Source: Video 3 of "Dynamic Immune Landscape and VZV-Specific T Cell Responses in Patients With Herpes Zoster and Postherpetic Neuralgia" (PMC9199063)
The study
The authors profile blood immune cells from patients with shingles (herpes zoster), with or without lasting pain afterwards, and measure cytokines released by their virus-specific T cells. In a separate cell-culture test they ask whether the cytokine TNF-α acts on sensory-neuron-like cells.

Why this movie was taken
It is one of four movies comparing PBS with 125, 250 and 500 ng/mL TNF-α; by its number this should be 250 ng/mL, though nothing in the frames confirms it. The cells are ND7/23, a line derived from dorsal root ganglion neurons, differentiated for 3 days with cAMP and NGF. They are loaded with Fluo-4 AM (green, brighter when cytosolic calcium rises), overlaid on a grey bright-field image. Confocal time-lapse, single panel. The methods give seven baseline readings before the stimulus, then one reading per second for 300 s; the movie has 80 frames, so its exact timing and the frame of addition are unsure. No scale bar or clock is visible in the frames shown.

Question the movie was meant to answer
Does the Fluo-4 calcium signal in these cells change after the stimulus is added, and if so, when and in which cells?

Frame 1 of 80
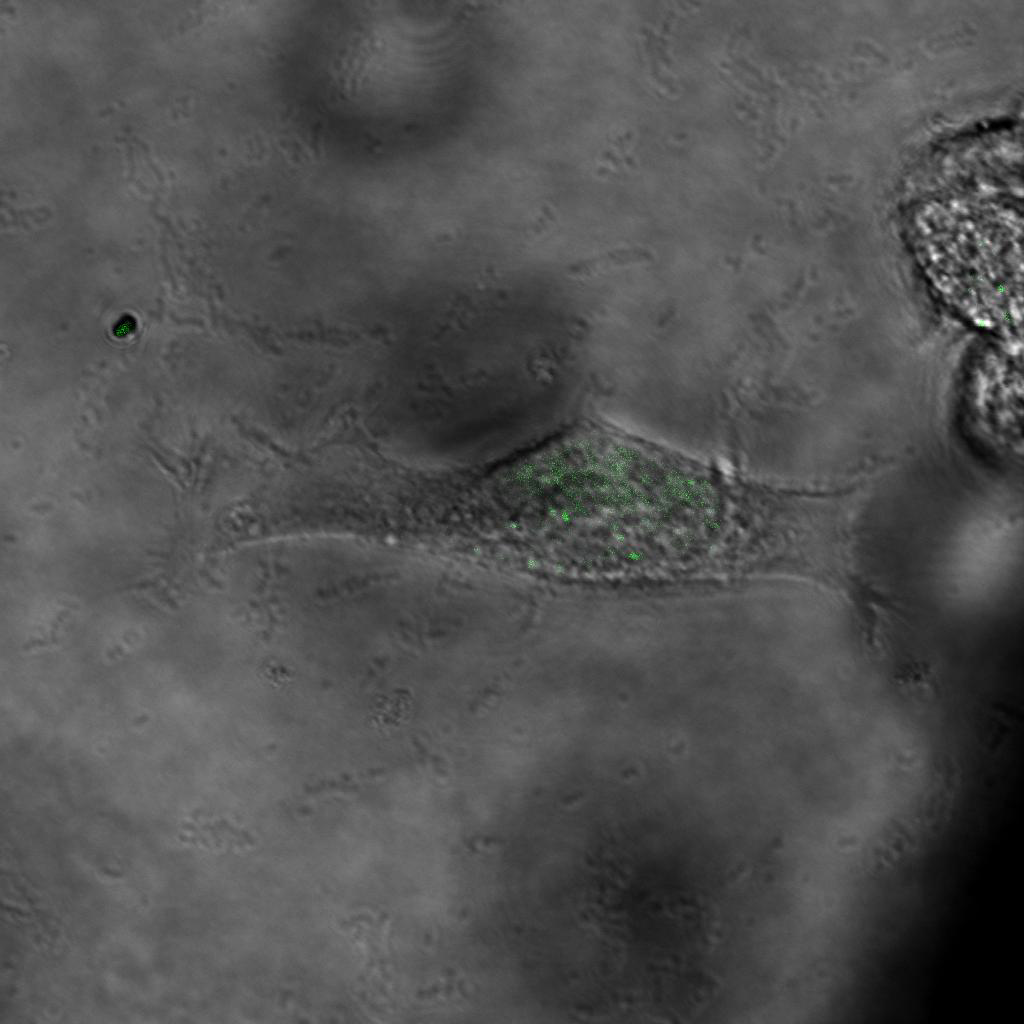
The main subject is an ND7/23 cell, a sensory-neuron-like hybrid of rat dorsal root ganglion neuron and mouse neuroblastoma. After three days of cAMP and NGF it lies flattened and roughly bipolar, its granular soma tapering into a broad process at each end. Such cells normally hold cytosolic calcium near 100 nM: pumps and exchangers expel it across the plasma membrane or load it into the ER, so opening calcium channels or releasing the stores produces a quick rise that Fluo-4 reports.

The experiment asks whether TNF-α triggers that rise. In other sensory neurons, TNF receptor 1 signalling through kinases such as p38 sensitises sodium and TRP channels, which could raise excitability and calcium entry.

For now the cell appears to be at rest, presumably before addition. Fluo-4 is faint and grainy over the upper soma, probably partly over the nucleus, and barely detectable in the processes. A few brighter puncta probably mark dye trapped in organelles, so they need not be local calcium release. The rounded cells at the edge show only isolated specks, meaning low calcium or poor dye loading. One frame cannot separate these, and Fluo-4 is not ratiometric, so each cell's own later change is the useful measure.

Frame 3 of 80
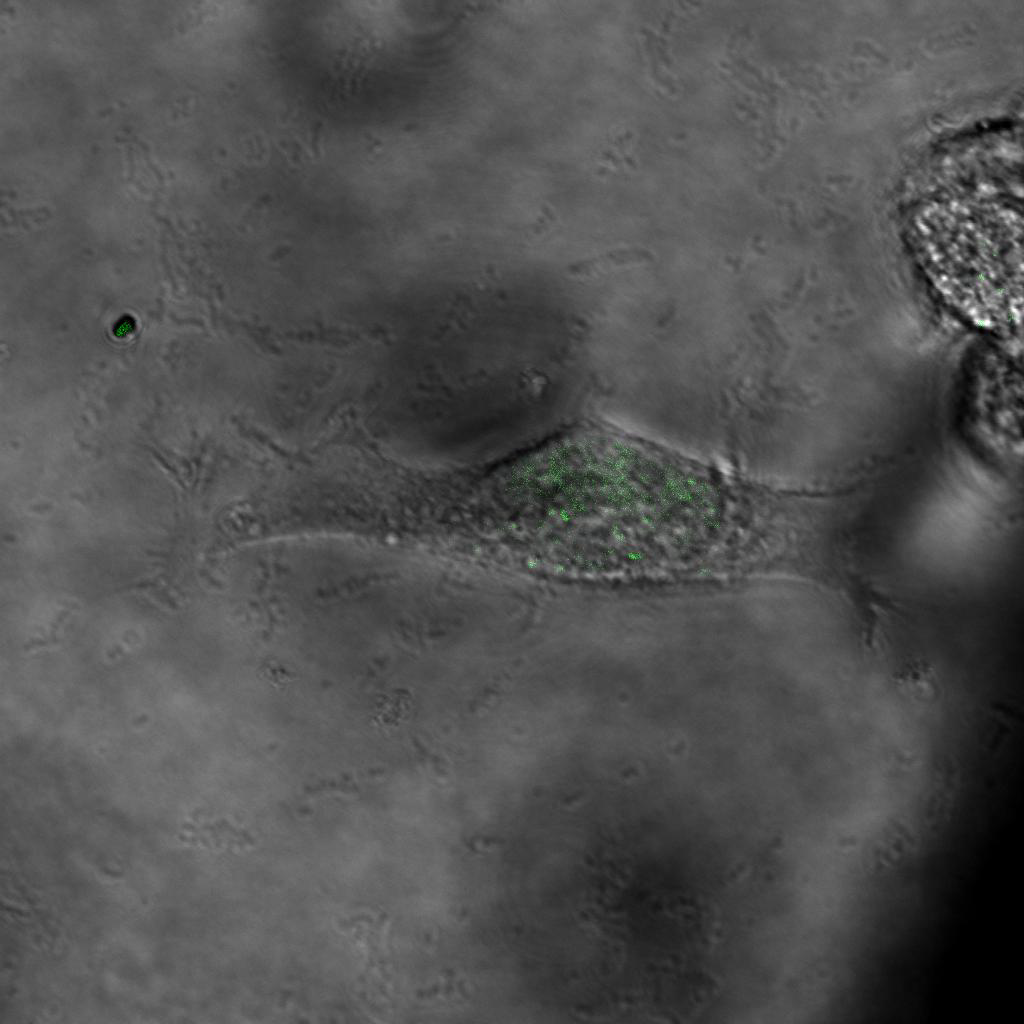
The ND7/23 cell still holds its resting calcium balance: Fluo-4 stays faint over the soma and nearly absent from the processes, with no rise beyond frame-to-frame grain and no wave spreading from the membrane. Any leak of calcium into the cytosol is apparently being matched by pumping out and ER uptake.

The brighter puncta keep their positions through all three frames. Spontaneous release from ER channels usually lasts tens of milliseconds to about a second and then fades, so this persistence favours the earlier reading of dye held in organelles, although the real frame interval is unknown. The rounded neighbours also keep only their specks.

The cell's outline and adhesions hold still while out-of-focus bodies above it drift in different directions, probably loosely attached cells or debris carried by the medium. One now shades the process facing the rounded cells, so its darkening there is not retraction. Fluid movement alone does not show that TNF-α has been added.

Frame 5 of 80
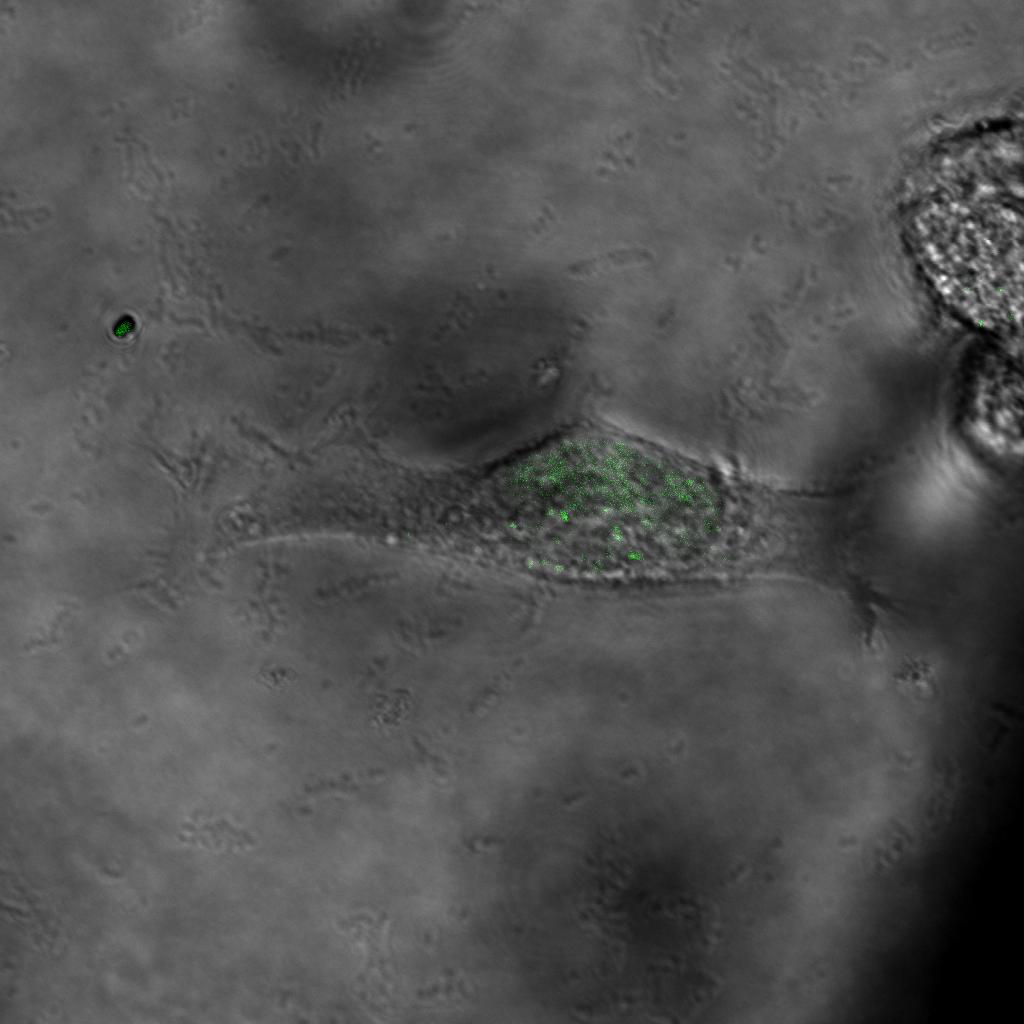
The ND7/23 cell is still close to its resting calcium level. The diffuse Fluo-4 signal over the upper soma gains about a fifth over two frames, slightly more than the grain, but neither process brightens. That could be the start of a slow rise, but the small bright particle lying apart from the cell gains by about as much over the first frames, so a slight focus or other optical drift explains it at least as well as channel opening or store release. The same puncta persist, and the upper rounded neighbour shows only fading specks.

The diffuse signal stops at a smooth, curved border inside the soma, leaving the granular cytoplasm beyond it dark. This strengthens the guess that much of it comes from the nucleus, where Fluo-4 often appears brighter than in the surrounding cytoplasm. Because calcium passes through nuclear pores, this region should follow a cytosolic rise with only a short delay, so it remains a useful readout.

The cell's edges and attachments stay put while the out-of-focus bodies keep drifting above it, so there is no sign of contraction or detachment.

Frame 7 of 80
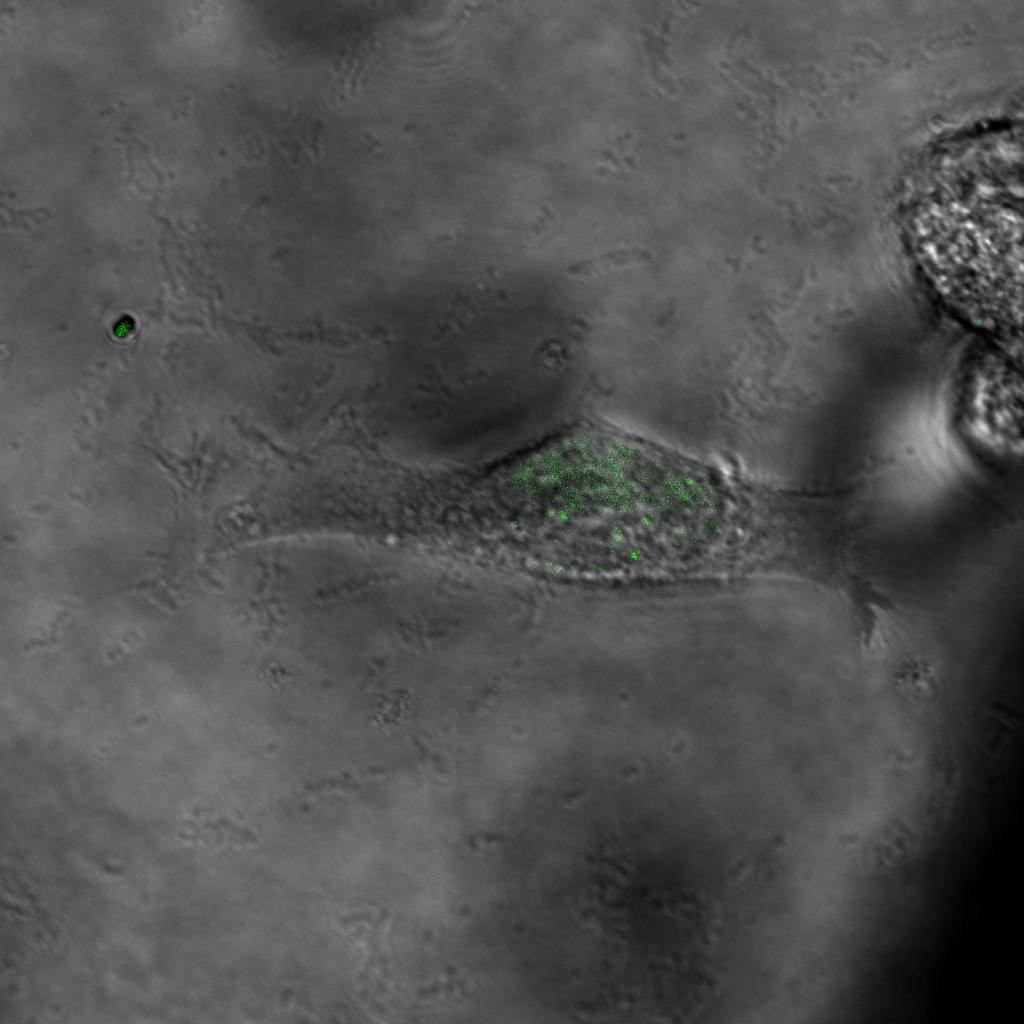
The ND7/23 cell remains near its resting calcium level. The small gain in the upper soma seen two frames ago neither grows nor disappears: Fluo-4 there stays about a quarter above the first frames. Channel opening or store release large enough to outpace the pumps would be expected to keep lifting the signal and to reach the cytoplasm beyond the border, but that cytoplasm and both processes stay dark. The detached particle keeps brightening and the specks in the upper rounded neighbour keep fading over the same frames, so slow focus drift is a more likely cause of the gain than calcium. The main puncta also persist.

If movie frames match readings one to one, this would be the last of the seven baseline readings, making these frames the reference for any later rise; that timing is a guess. The out-of-focus body beside the rounded cells keeps shifting, while the cell's outline and adhesions hold still, so the moving shadow over its process is not a response by the cell.

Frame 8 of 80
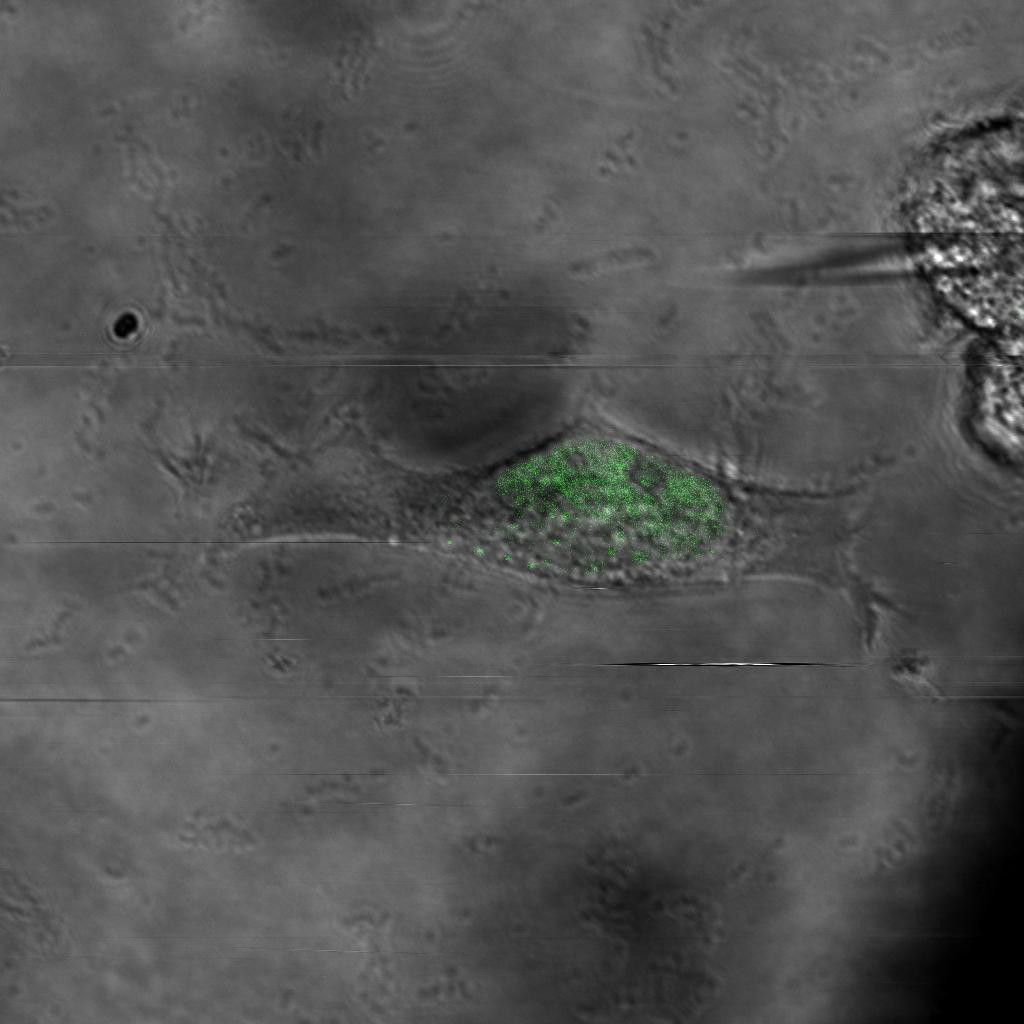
Liquid has probably just been added, and the ND7/23 cell's Fluo-4 signal doubles in the same frame, most likely because the focal plane has been knocked rather than because calcium has jumped. Objects swept past during the scan leave streaks, and the out-of-focus body over the process is gone, so this is likely stimulus delivery. At the same moment the detached particle loses all its fluorescence, the upper rounded neighbour loses its last specks, the soma's puncta rearrange, and even debris fixed to the dish changes its bright-field texture.

The soma signal is denser and more continuous than before, and round dark gaps within it resemble nucleoli, strengthening the idea that much of it is nuclear. Both processes stay dark.

A real calcium pulse is not excluded. Flow opening mechanosensitive channels, perhaps Piezo channels, could act this fast, whereas TNF receptor signalling through kinases usually needs longer than about a second. A sustained or growing signal after the focus settles would favour calcium entry or store release, while a PBS addition is needed to separate TNF-α from flow.

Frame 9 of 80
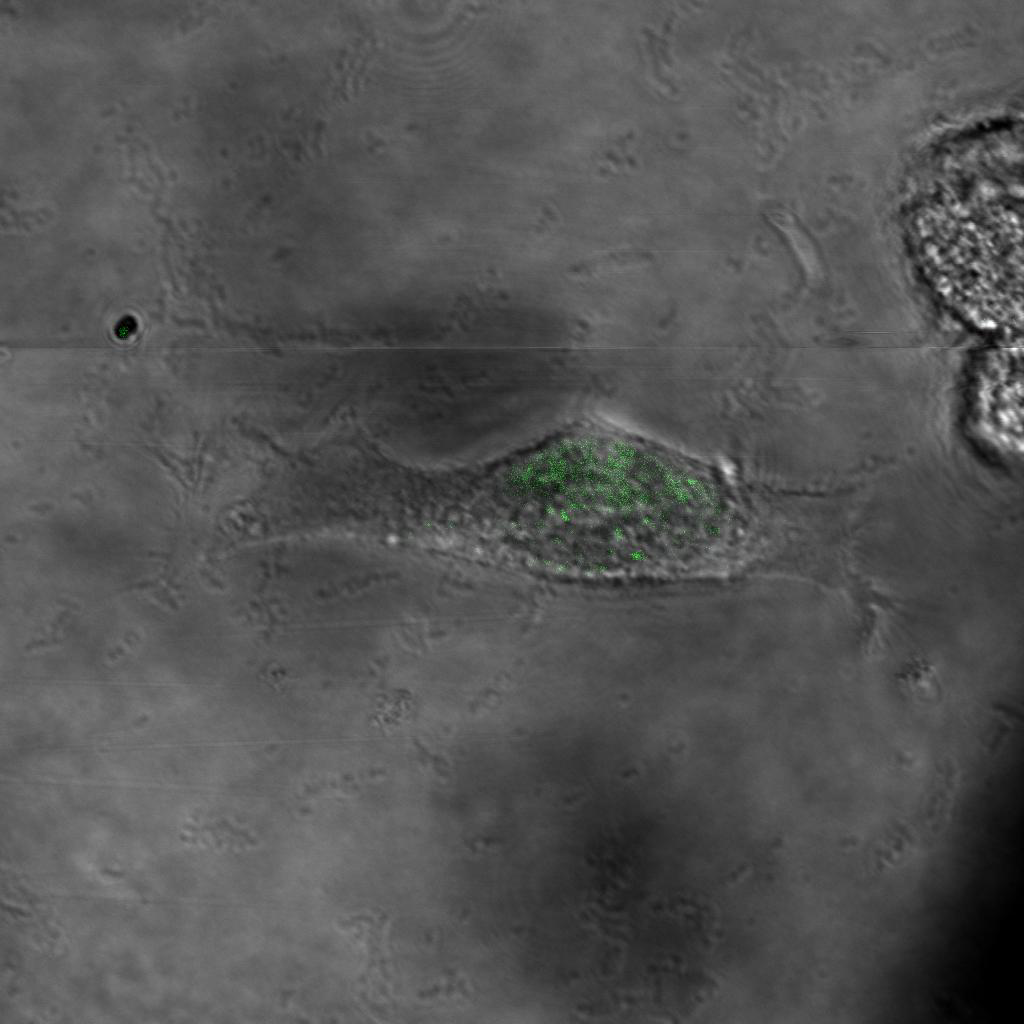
The ND7/23 cell does not sustain the jump. Within one frame its Fluo-4 signal falls back most of the way, to a patchy haze over the probable nucleus about 40% above the frames just before addition. No wave travels into the processes, which stay dark, and the rounded neighbours do not brighten.

A brief calcium pulse cleared by plasma-membrane and ER pumps could do this, but nuclear calcium usually declines over several seconds, so the fall is rather fast if frames are about a second apart. A focal shift that has largely reversed fits better: the puncta in the granular cytoplasm return to their pattern from before the addition, and the detached particle regains part of its fluorescence. The cell's bright-field edges and granules do not return fully to their earlier contrast, so the plane has settled slightly away from where it started. The small remaining gain could therefore be optical or the foot of a true rise.

Fewer streaks cross the field, so the strongest flow has passed. The cell stays attached, and a TNF-α response could still develop later.

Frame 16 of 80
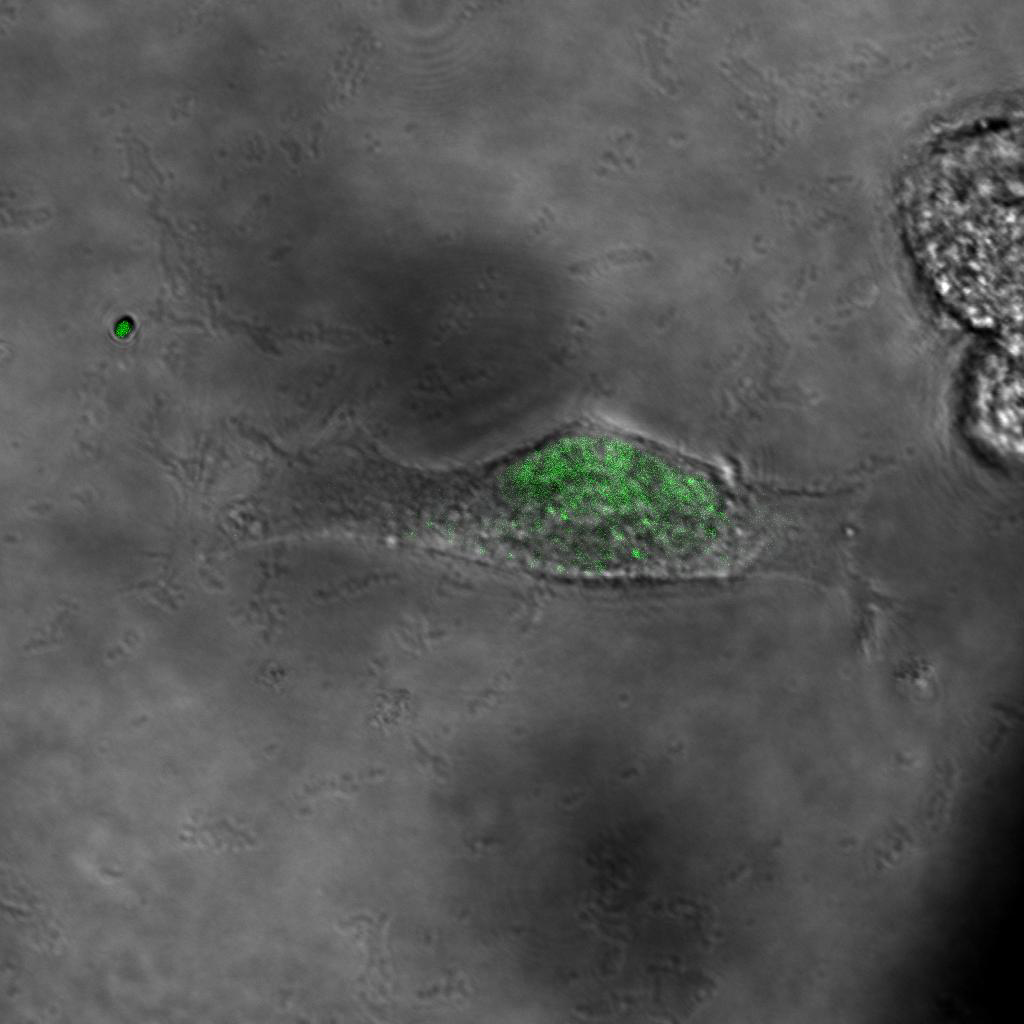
The ND7/23 cell begins a sustained calcium rise almost directly after the probable addition, probably because channel entry or ER release is outpacing its pumps. Fluo-4 over the probable nucleus is already climbing one frame after the jump settles, pauses around frames 12 to 15, then climbs again to more than three times its baseline. The granular cytoplasm follows more weakly, and the bases of both processes are only just detectable. This stepwise climb fits slow entry or release better than a single action potential or an abrupt store discharge, and no wave is seen.

The detached particle also brightens by about half between frames 10 and 16 and the cell's lower edge gains contrast, so slow focal drift adds to the signal. The cell's own signal nearly doubles over those frames, so drift is unlikely to be the whole cause.

The short delay leaves little time for slow kinase signalling unless frames are several seconds apart: a 5 min TNF-α exposure sensitised channels through p38 in rat sensory neurons (PMC8048296). A lingering flow response remains possible. The rounded neighbours stay dark, perhaps because they are poorly loaded or unresponsive.

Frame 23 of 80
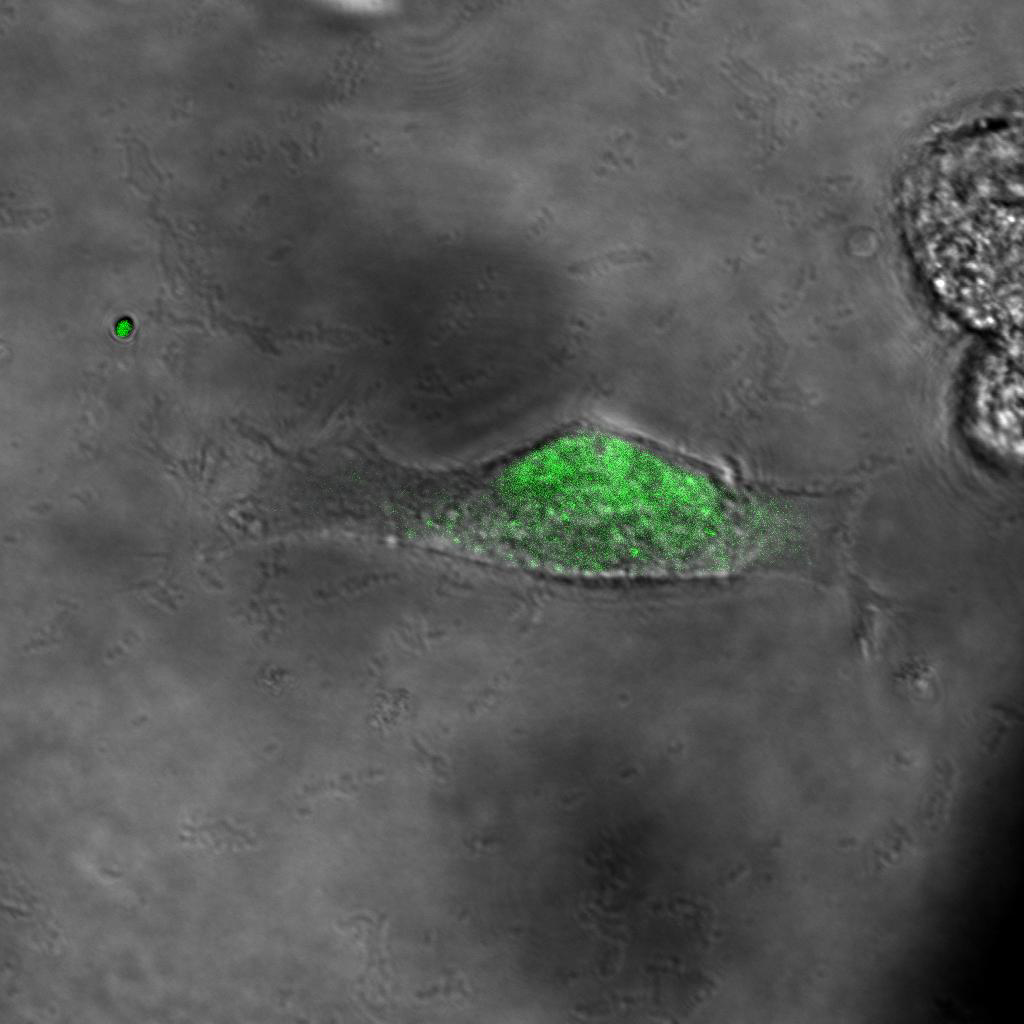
The ND7/23 cell's calcium rise is now cell-wide and still climbing, so influx or release continues to exceed what the plasma-membrane and ER pumps can clear. Fluo-4 strengthens steadily in the probable nucleus, fills more of the granular cytoplasm, and becomes detectable at the base of both processes. The processes probably lag because they are thin and hold little dye, crossing the detection threshold late; no sharp front moves outward as a wave would.

The granules and vesicles now stand out as dark gaps in the brightening cytosol, which fits free dye reporting calcium around organelles that exclude it. Continued climbing without a peak favours ongoing entry, perhaps store-operated or through TRP channels, over a single store discharge, which usually fades.

The cell keeps its outline and attachments, but the detached particle is also somewhat brighter, so a small optical contribution remains. The rounded neighbours stay dark, so a shared response is not shown, and TNF-α is not yet separable from the effects of flow.

